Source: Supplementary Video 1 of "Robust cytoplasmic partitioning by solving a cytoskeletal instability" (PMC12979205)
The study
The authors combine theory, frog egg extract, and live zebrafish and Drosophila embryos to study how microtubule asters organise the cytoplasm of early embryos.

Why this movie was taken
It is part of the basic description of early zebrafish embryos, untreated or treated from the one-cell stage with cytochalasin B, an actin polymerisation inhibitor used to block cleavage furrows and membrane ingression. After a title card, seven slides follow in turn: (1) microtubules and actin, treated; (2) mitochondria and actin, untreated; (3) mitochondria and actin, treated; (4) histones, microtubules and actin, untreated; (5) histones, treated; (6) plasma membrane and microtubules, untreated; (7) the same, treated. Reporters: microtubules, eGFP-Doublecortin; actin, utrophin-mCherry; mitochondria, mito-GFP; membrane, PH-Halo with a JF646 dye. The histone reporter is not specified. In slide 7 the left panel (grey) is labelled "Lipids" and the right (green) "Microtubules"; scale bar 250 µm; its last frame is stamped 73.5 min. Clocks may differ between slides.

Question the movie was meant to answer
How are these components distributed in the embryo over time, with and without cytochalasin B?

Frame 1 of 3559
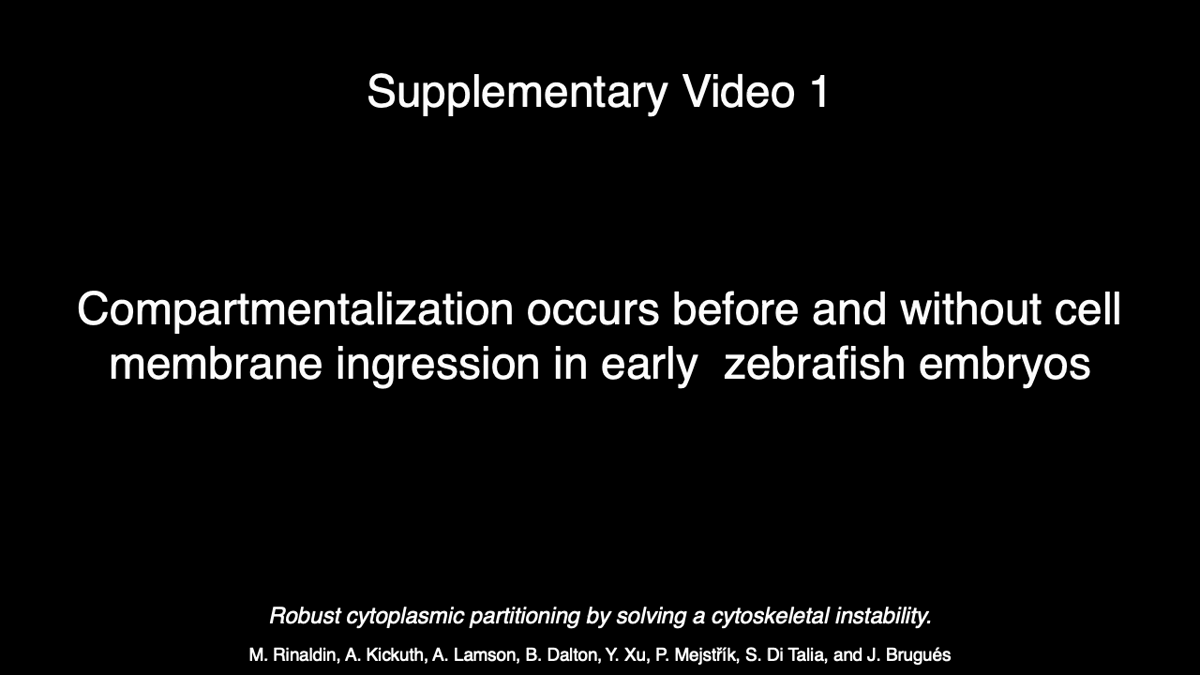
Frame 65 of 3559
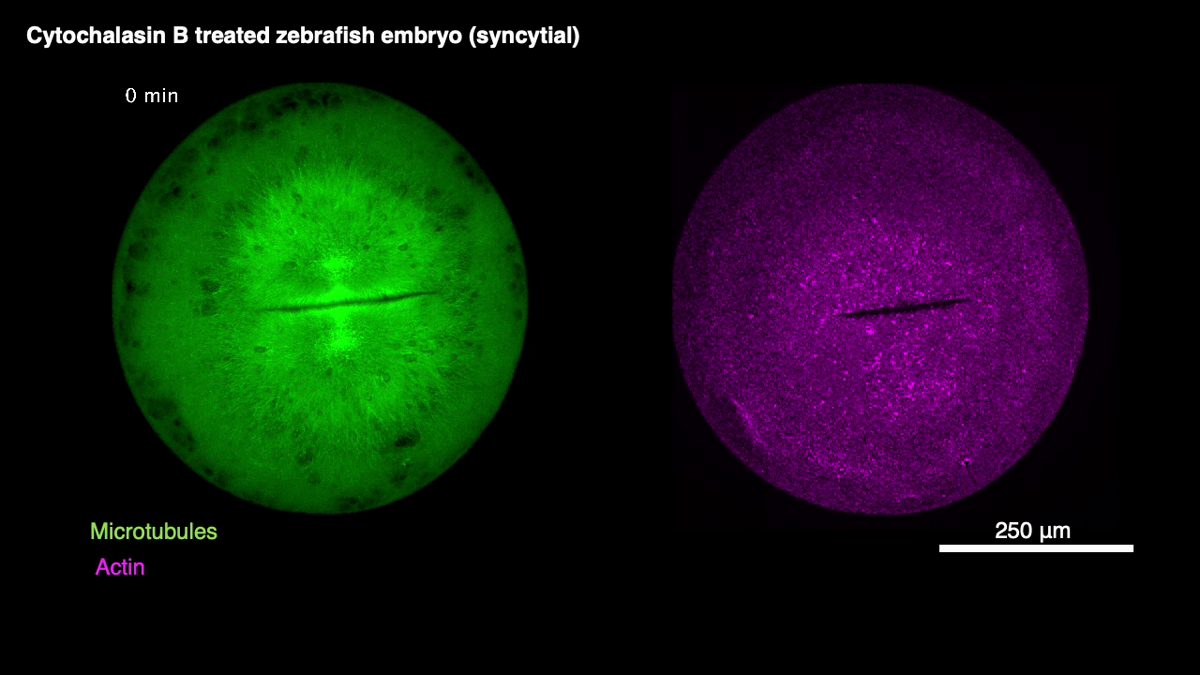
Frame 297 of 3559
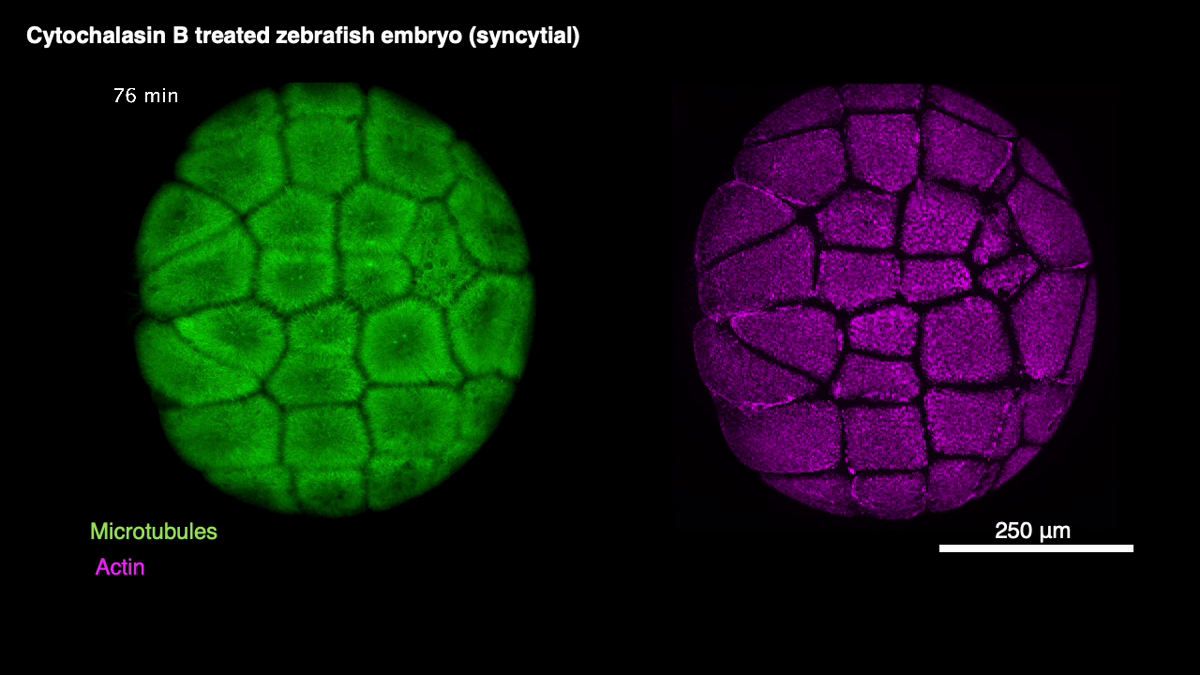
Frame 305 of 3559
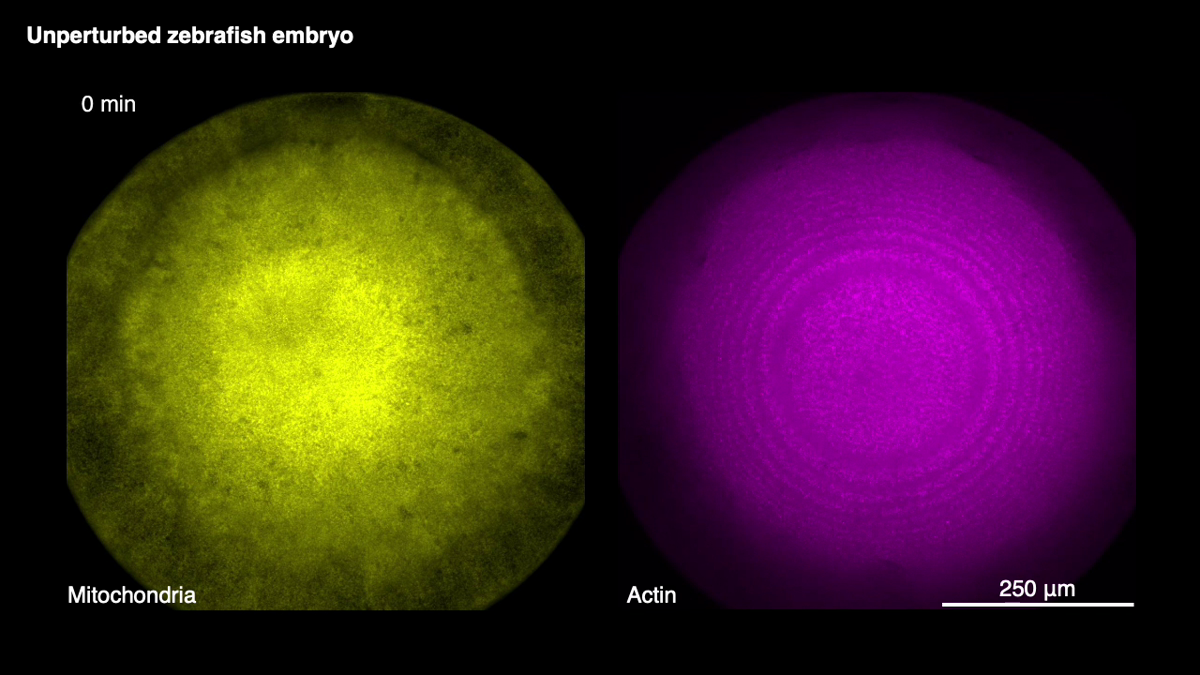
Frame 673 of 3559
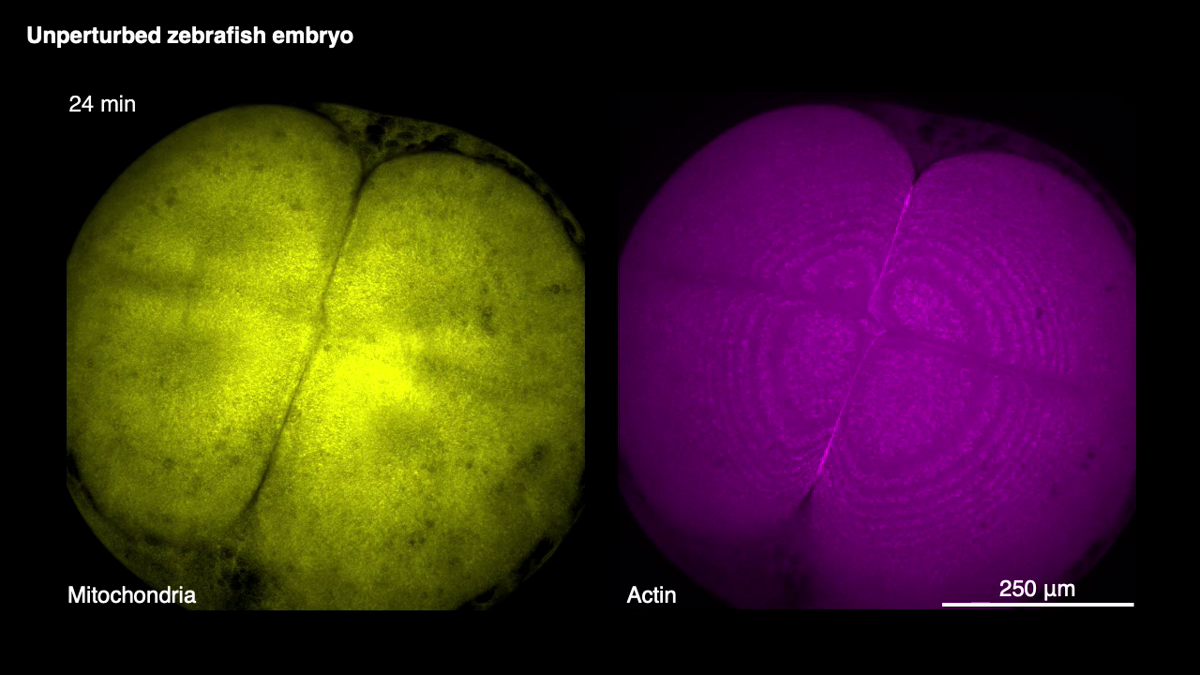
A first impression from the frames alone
A squeezed wedge territory with one resolved centrosome-like focus may give rise to an aster-poor compartment. Seen: at 46 min most of the eight territories hold two bright Doublecortin foci. The small wedge, where two seams converge, shows only one, and the upper-right territory also appears to show one. At 76 min a polygon in about the same sector is full of round reporter-free bodies and lacks a clear aster, while utrophin gaps there cut unusually small pieces. Inference: a small territory may have lost or been unable to maintain an aster, and its neighbours' asters then define its borders. This could be a local failure of the partitioning that the paper's title calls a cytoskeletal instability. Descent of one territory from the other is inferred from position only, and the second focus may lie out of focus.

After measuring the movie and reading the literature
Squeezed embryo territory still builds spindles
In one drug-treated fish embryo that cannot split into cells, a small wedge of cytoplasm that seemed to be losing its organising centre built a division spindle, and the aster-poor patch next seen in its outer part built a small spindle one cycle later; whether that patch's centre lay deeper or was just small was not tested.

Not tested: slide 1 has no z-stack and no DNA or centrosome marker, so depth, true size and descent are inferences, and the sequence was followed in one embryo.

Cytochalasin B stops the zebrafish embryo from cutting itself into cells, yet microtubule asters still divide the surface into territories. The first reader saw a small wedge at 46 min with one Doublecortin focus, and at 76 min a granular, aster-poor polygon in the same sector, and proposed that an aster had been lost.

What was seen is real. At 46 min the wedge and the upper-right territory, 2 of 8, show one focus each. The wedge covers 0.20-0.28 of the surface of the three territories that could be measured. The late polygon is granular, and utrophin breaks there into two small pieces.

The frames between contradict the proposed loss. Two minutes after the single foci, 8 of 8 territories hold a spindle. The upper-right spindle is full length; the wedge's is short, about 35 px against 38-53. A single focus is therefore a poor sign of a missing pole. At 54 min the wedge's two telophase bodies lie 14 px apart, against 19-22 in five other pairs. The inner one organises a strong aster; the outer sector becomes the coarse patch. No clear microtubule-poor seam opens between them, unlike the control pair, while utrophin separates them. At 66-68 min the patch holds its own small, bent spindle, with 0.18-0.38 of the integrated signal of five others. By 76 min there are two small cortical pieces, as expected if it divided.

Why it looks aster-poor is open. A shallow cut over a tilted or deeper territory is my first choice (0.5). The paper draws stacked asters, and in slide 7 a territory without a spindle in plane later shows an aster. Against depth, the wedge spindle is as bright and wide as its neighbours and both telophase bodies are in plane, so a truly small spindle is a close rival (0.35). Against continuity, the patch shows no focus at 58-62 min. Its texture does not stand out in a whole-disc scan.

Supplementary Video 14 gives a similar wedge and coarse patch, but no spindle is seen in the wedge and the slide ends too soon. The later spindle is thus 1 of 3 embryos with such a patch.

The paper prints this frame in Fig. 1e,f without comment; its invasions are in arrested or perturbed embryos. The case fits the paper's claim that fast cycling protects partitioning. Interest is modest.

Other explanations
(1) Truly small spindle and aster in an undersized territory. For: small area, short but bright wedge spindle, weak later spindle, small pieces. Against: the inner sister's spindle next cycle is full size (51 px), though the inner compartment is no longer small. About 0.35; not exclusive of depth, not separable here. (2) Transient local invasion: the inner aster overruns the outer. For: no clear seam between sisters; small asters are invaded in arrested embryos. Against: utrophin separates the two and the sector still builds a spindle. About 0.1. (3) First reader's reading, lasting loss of centrosome or aster. For: no focus at 58-62 min. Against: spindle at 48 min, spindle in the patch at 66-68 min, two pieces at 76 min. About 0.05 (an acentrosomal spindle, or one from a neighbour, is not excluded without markers). (4) Defective outer daughter (monopolar or aneuploid). For: small, bent spindle at 68 min. Untested; overlaps with (1). (5) Display or splice artefact: patch persists about 20 min in two channels; unlikely.

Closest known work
Nearest, and the only paper opened: PMC12979205, the source. Same: this embryo and figure; small or unequal asters invaded when the cycle is arrested; asters at several depths. Left as new: only the follow-up of one undersized territory through two mitoses in a cycling embryo. Abstract only, not opened: PMC10627822 (aster spacing in enucleated C. elegans embryos; nucleus-free asters); PMC8691831 (cell geometry in unequal ascidian divisions; real membranes); PMC5207775 (large aster growth); PMC2686166 (Aurora B mutant zebrafish with furrow defects). From memory, not tested: geometry-based cleavage models would predict tilted spindles in small blastomeres.

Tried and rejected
Aster loss as read from single foci: rejected, since 2 of 2 single-focus territories make a spindle. Empty polygon: rejected by its small spindle. Texture score as an objective detector: failed, not above seams and rim. Automatic peaks and areas: peaks include timestamp, rim and seams, and left-side territories merged, so only values checked by eye were used. Splices: no duplicated frames within slide 1 at the decoded spacing. Not run because the data do not exist here: z-position, DNA and centrosome identity.

